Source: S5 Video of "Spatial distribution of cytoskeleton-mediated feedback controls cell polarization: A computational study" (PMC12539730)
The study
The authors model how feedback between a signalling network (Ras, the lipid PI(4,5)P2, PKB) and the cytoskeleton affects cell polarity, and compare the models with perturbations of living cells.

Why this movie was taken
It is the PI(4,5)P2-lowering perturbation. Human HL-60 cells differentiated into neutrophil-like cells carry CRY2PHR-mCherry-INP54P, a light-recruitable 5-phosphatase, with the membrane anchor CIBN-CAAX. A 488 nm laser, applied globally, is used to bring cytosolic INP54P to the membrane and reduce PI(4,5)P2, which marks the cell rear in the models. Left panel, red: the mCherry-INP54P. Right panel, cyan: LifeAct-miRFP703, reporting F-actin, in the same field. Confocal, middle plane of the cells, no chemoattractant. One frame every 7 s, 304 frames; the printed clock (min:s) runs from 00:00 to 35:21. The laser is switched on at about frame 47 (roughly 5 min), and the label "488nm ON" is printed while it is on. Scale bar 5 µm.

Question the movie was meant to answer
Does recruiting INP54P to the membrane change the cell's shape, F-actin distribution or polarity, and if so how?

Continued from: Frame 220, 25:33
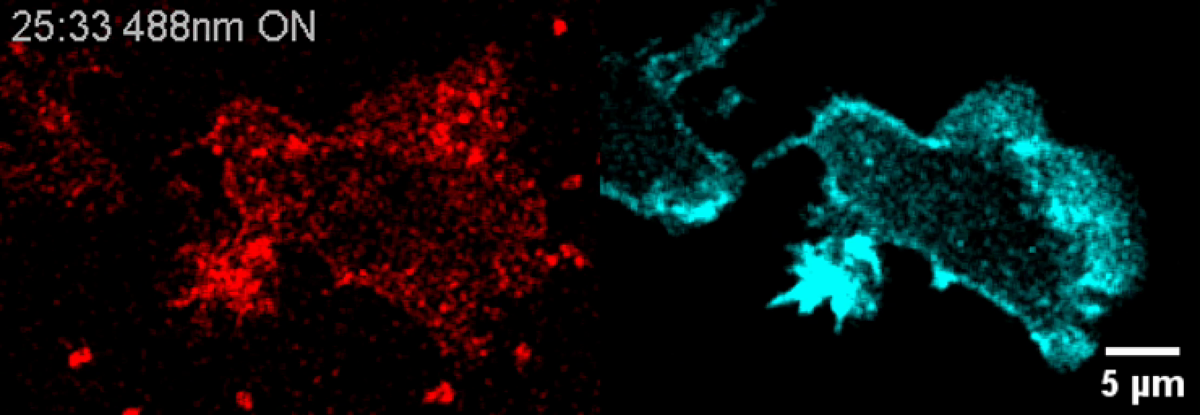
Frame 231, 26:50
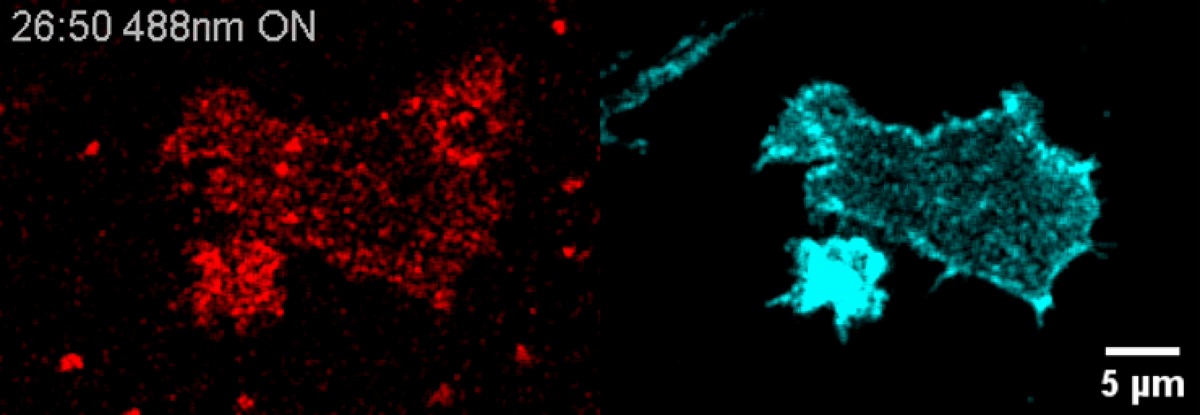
The cell loses its third front and starts protruding from the dome end that had been drawing in, so its front and rear are not fixed. The fan fails piecemeal. By 26:01 its lobe beside the round neighbour has collapsed into an F-actin-rich band and spike and its other edge has drawn into a dense band, while the middle still pushes out 1-2 µm. That last lobe then pulls back, fastest between 26:08 and 26:22, and by 26:50 the edge sits some 4-5 µm behind its peak. F-actin first piles up there, then thins to a cortex concave between pointed corners, as contraction against residual adhesions would produce.

The dome end stays wispy until 26:22, then grows a speckled sheet that becomes an F-actin-edged lobe by 26:50. Freed actin regulators or lower tension could link the collapse to this switch, though the adjacent cell's withdrawal may also matter.

The original actin-rich end rounds up but persists. INP54P lines the cortex clearly around 26:15-26:30, then looks more diffuse as the section drops toward the base. Polarity again forms but does not last.

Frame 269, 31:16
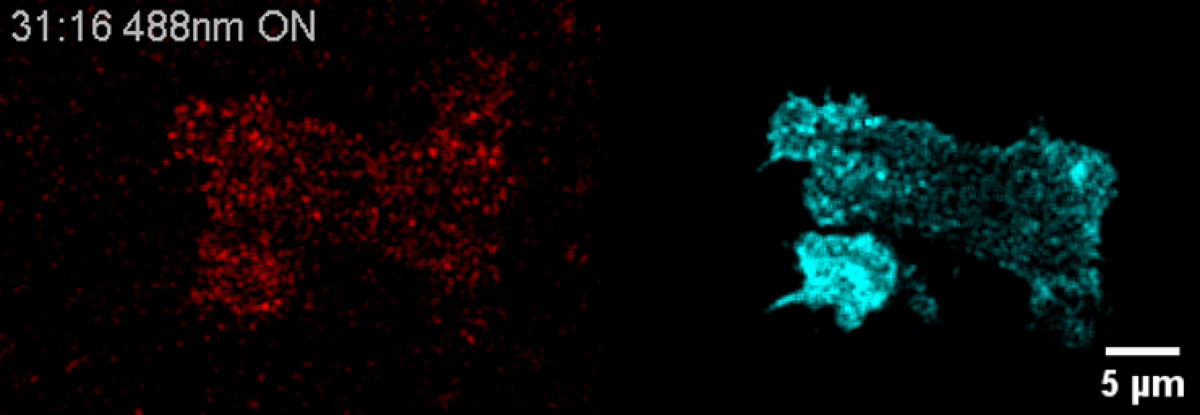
The cell builds a fourth broad front on the same flank and loses it again. At 27:32 the flank is drawn straight, with dense F-actin at its corners, and INP54P lines much of the margin, supporting continued recruitment. The edge thickens by 28:21 as the dome lobe collapses into F-actin-rich arms, so the switch to that end was brief. From the far corner a speckled sheet advances 3-4 µm by 29:45, leaving a dense band behind it. By 30:34 most of it has withdrawn, and F-actin rings and ruffles return at the dome.

Fan peaks near 18:35, 22:15, 26:00 and 29:45 are spaced 3.6-3.7 minutes apart, a regular rhythm suggesting excitable assembly followed by delayed inhibition and recovery. The dome often retracts as the flank advances; the ends could compete through tension or limited actin regulators.

The earlier rounds ratcheted forward, each withdrawal stopping about 3-4 µm beyond the last, but this one returns to where it began, so the cell gains no ground. The original actin-rich end extends and retracts its own strand and still shows no F-actin link in this plane. The dimming at 31:16 is mainly focus, since substrate debris vanishes with it.

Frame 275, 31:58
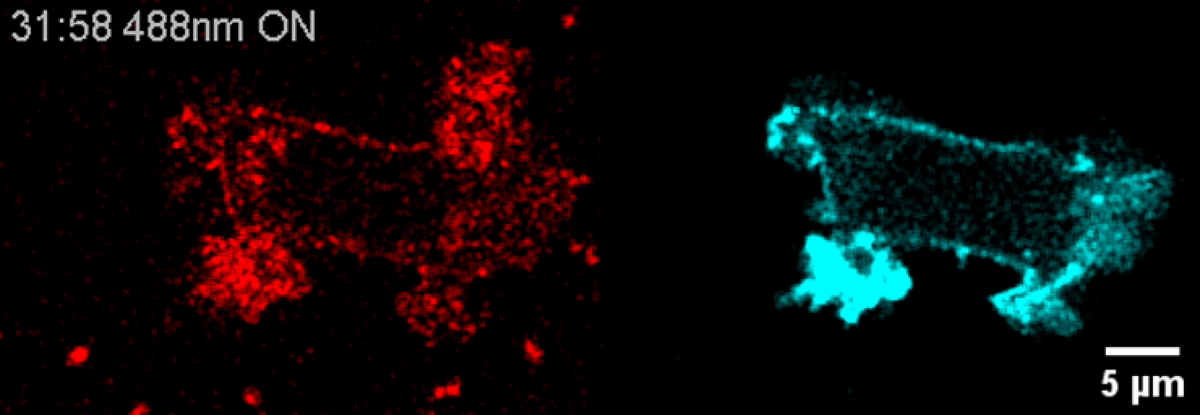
The cell launches a fifth broad front on the same flank, within about a minute of withdrawing the fourth. Its face advances in every frame, about 4 µm in 42 s. F-actin fills the sheet to its edge, and by 31:51-31:58 a second lobe, also containing INP54P, spreads past the dense band at the far corner. As in earlier rounds, assembly seems to restart from that band, probably as an excitable network recovers. The fan has restarted sooner after its last peak than a strict 3.6-minute cycle needs, if it peaks soon.

INP54P again traces the flank beside the round neighbour and the dome face, with cortical signal about 2.5 times that just beneath, among the clearest recruitment of the movie and more than 25 minutes into illumination. These outlines return abruptly at 31:30 together with the substrate debris, so the focal plane has come back up from beneath the cell, and the loss of the dome's rings cannot be read as collapse.

The original actin-rich end reabsorbs a side lobe but stays put, and in this section its F-actin again abuts the body. Repeated use of one flank suggests local memory, perhaps residual actin or adhesion, that survives global phosphatase recruitment.

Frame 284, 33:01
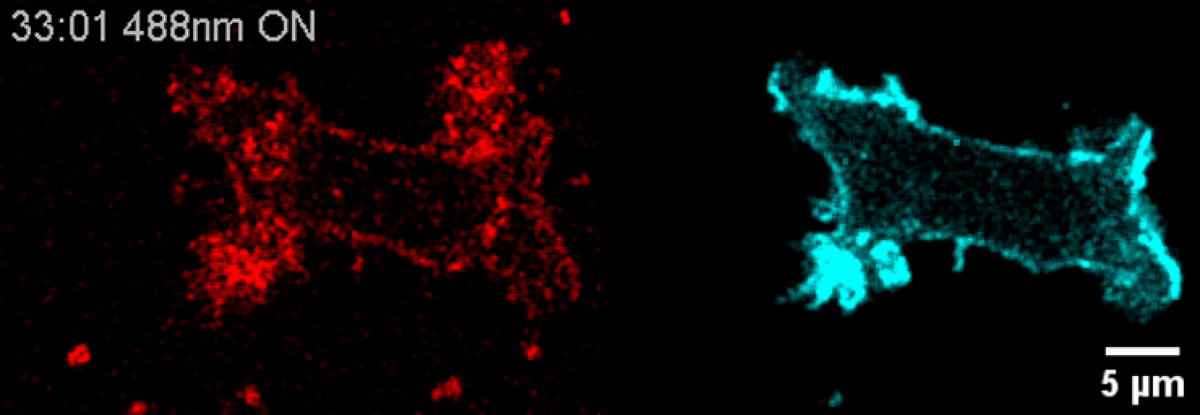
The cell's fifth front splits and stalls, and its remaining protrusion turns sideways. By 32:12 a notch divides the sheet into two lobes, and the one away from the round neighbour rounds out and pushes forward until about 32:33, when its tip meets the edge of the imaged field, so its full reach may be underestimated. The separate far-corner projection, which could have seeded assembly, instead narrows and is absorbed by 32:54, so that band does not always restart a front. F-actin then condenses along the face, concave from about 32:40, as failed protrusion under cortical tension would produce, while a sparse sheet persists below the larger lobe.

This peak comes under three minutes after the fourth, against 3.6-3.7 minutes for the earlier ones, so the rhythm is excitable rather than clock-like. The dome also carries a thick F-actin band from 32:12, so the two ends do not strictly alternate. Focus probably dipped toward the base, since debris dimmed and INP54P filled the nuclear region before its outline returned, but the dome band outlasts that return.

The original actin-rich end buds a ringed lobe, probably a ruffle or cup. Several sites remain active at once.

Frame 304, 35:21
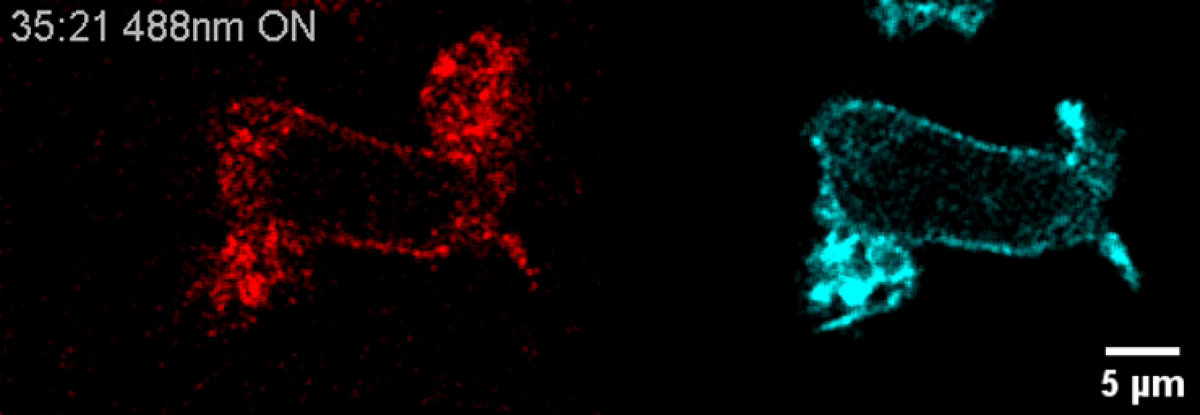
The cell withdraws its fifth front and shortens from both ends, finishing smooth-sided and elongated with no dominant front. The larger lobe is gone by 33:50, a small sheet appears on the face, and F-actin then straightens along that face as it draws back about 3 µm. Where the lobe withdrew, a spike's tip stays nearly fixed while the face retreats, as an adherent retraction fibre would, although its thickening suggests added actin. The dome's heavy band thins to smooth cortex as that end retreats about 2 µm. Substrate debris fades from about 34:40 and is gone by 35:21, so the plane rises, and the last thinning of face F-actin to speckles may be optical.

Beside the round neighbour, F-actin forms a stalked knob within its INP54P outline, probably a projection at their contact, though the neighbour could own it. The original actin-rich end ruffles into rings.

INP54P lines both flanks at about twice the signal just beneath, so recruitment persists 30 minutes in. The section, again above the debris as before the light, is about 1.6 times its pre-light area, and the body centre lies some 12 µm from its pre-light position, a slow net shift. Repeated, multi-sited fronts thus accompany recruitment without stable polarity. Without a PI(4,5)P2 reporter or light-only control, causation remains unproven.

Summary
Neutrophil-like cells form a front by self-reinforcing branched actin assembly, while PI(4,5)P2 and actomyosin restrain the rear and sides. Before illumination the cell is already polarized: from 00:00 to about 05:00 its broad, ruffling end pushes out and withdraws lobes and its opposite end tapers. Within about a minute of light, INP54P shifts from the cytoplasm onto the cortex, where it stays to the end. The narrow end is drawn in by about 12:00, F-actin appears at several sites (about 13:18), and rings and a flank lobe form (15:03). From 17:37 a broad sheet is visible on one flank. That flank then fires five F-actin-filled sheets, peaking near 18:35, 22:15, 26:00, 29:45 and 32:33, each advancing at about 4-6 µm/min and then failing through notching, stalling or retraction. The original actin-rich end stays put while the body swings about 12 µm around it to reach the round neighbour. The cell finishes elongated, about 1.6 times its pre-light section, without sustained single-front migration.

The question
Partly. Recruitment itself is clear: the cortical INP54P signal rises from below to 1.4-2.5 times that just beneath (04:26 against 07:00, 31:37 and 35:07). After the light, the cell changes from one tapered axis to a broader, multi-sited and unstable shape, and F-actin shifts from one ruffling end to repeated sheets on a new flank (00:00 against 15:03, 22:10 and 25:33). Polarity is not abolished, since coherent fronts form, but they do not last. This fits lowered PI(4,5)P2 easing rear and lateral inhibition: in Dictyostelium, lowering it by INP54P recruitment makes actin waves spread further and, after about 10 minutes, synchronise into oscillation [PMC6413885], and widens pseudopods into lamellipodia-like sheets [PMC12380181].

The movie cannot prove cause. It follows one readable cell over a short baseline and lacks a PI(4,5)P2 reporter and a light-only control. The sheets first show when the focal plane drops to the substrate at 17:37, so their onset is not timed and flat sheets in the higher baseline plane would have been missed. Cells from a companion movie, with a different construct and before their laser, also make broad F-actin fans, split fronts and turn. Fans alone are therefore not the effect; recurrence on one flank without a lasting rear is the better candidate.

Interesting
1. The same flank fires five sheets although illumination is global, the first four 3.6-3.7 minutes apart and the last under three. The repetition is clear; an excitable network with local memory from residual actin or adhesions is a moderate-confidence guess. Test by imaging Ras or PI3K activity with adhesion markers, comparing front timing before and after recruitment, and using catalytically dead INP54P.

2. The original actin-rich end keeps ruffling while its F-actin link to the body comes and goes: present at 23:13, absent at 26:50, again abutting the body at 31:58. It reappears when the focal plane is higher, and INP54P joins the two at 35:21, so the link probably passes above the low plane and the end is an adherent, semi-independent domain rather than a separating fragment. Confidence is moderate. Test with a membrane dye, z-stacks and photobleaching of cytoplasmic protein across the link.

3. The recurrent flank faces the round neighbour, the first sheet already reaches it by 18:47, and an F-actin knob lies within that neighbour's INP54P outline at 35:21. Contact or secreted cues could bias front choice; confidence is low, as position may be coincidence. Test with isolated cells against pairs, receptor blockade and differently labelled membranes.

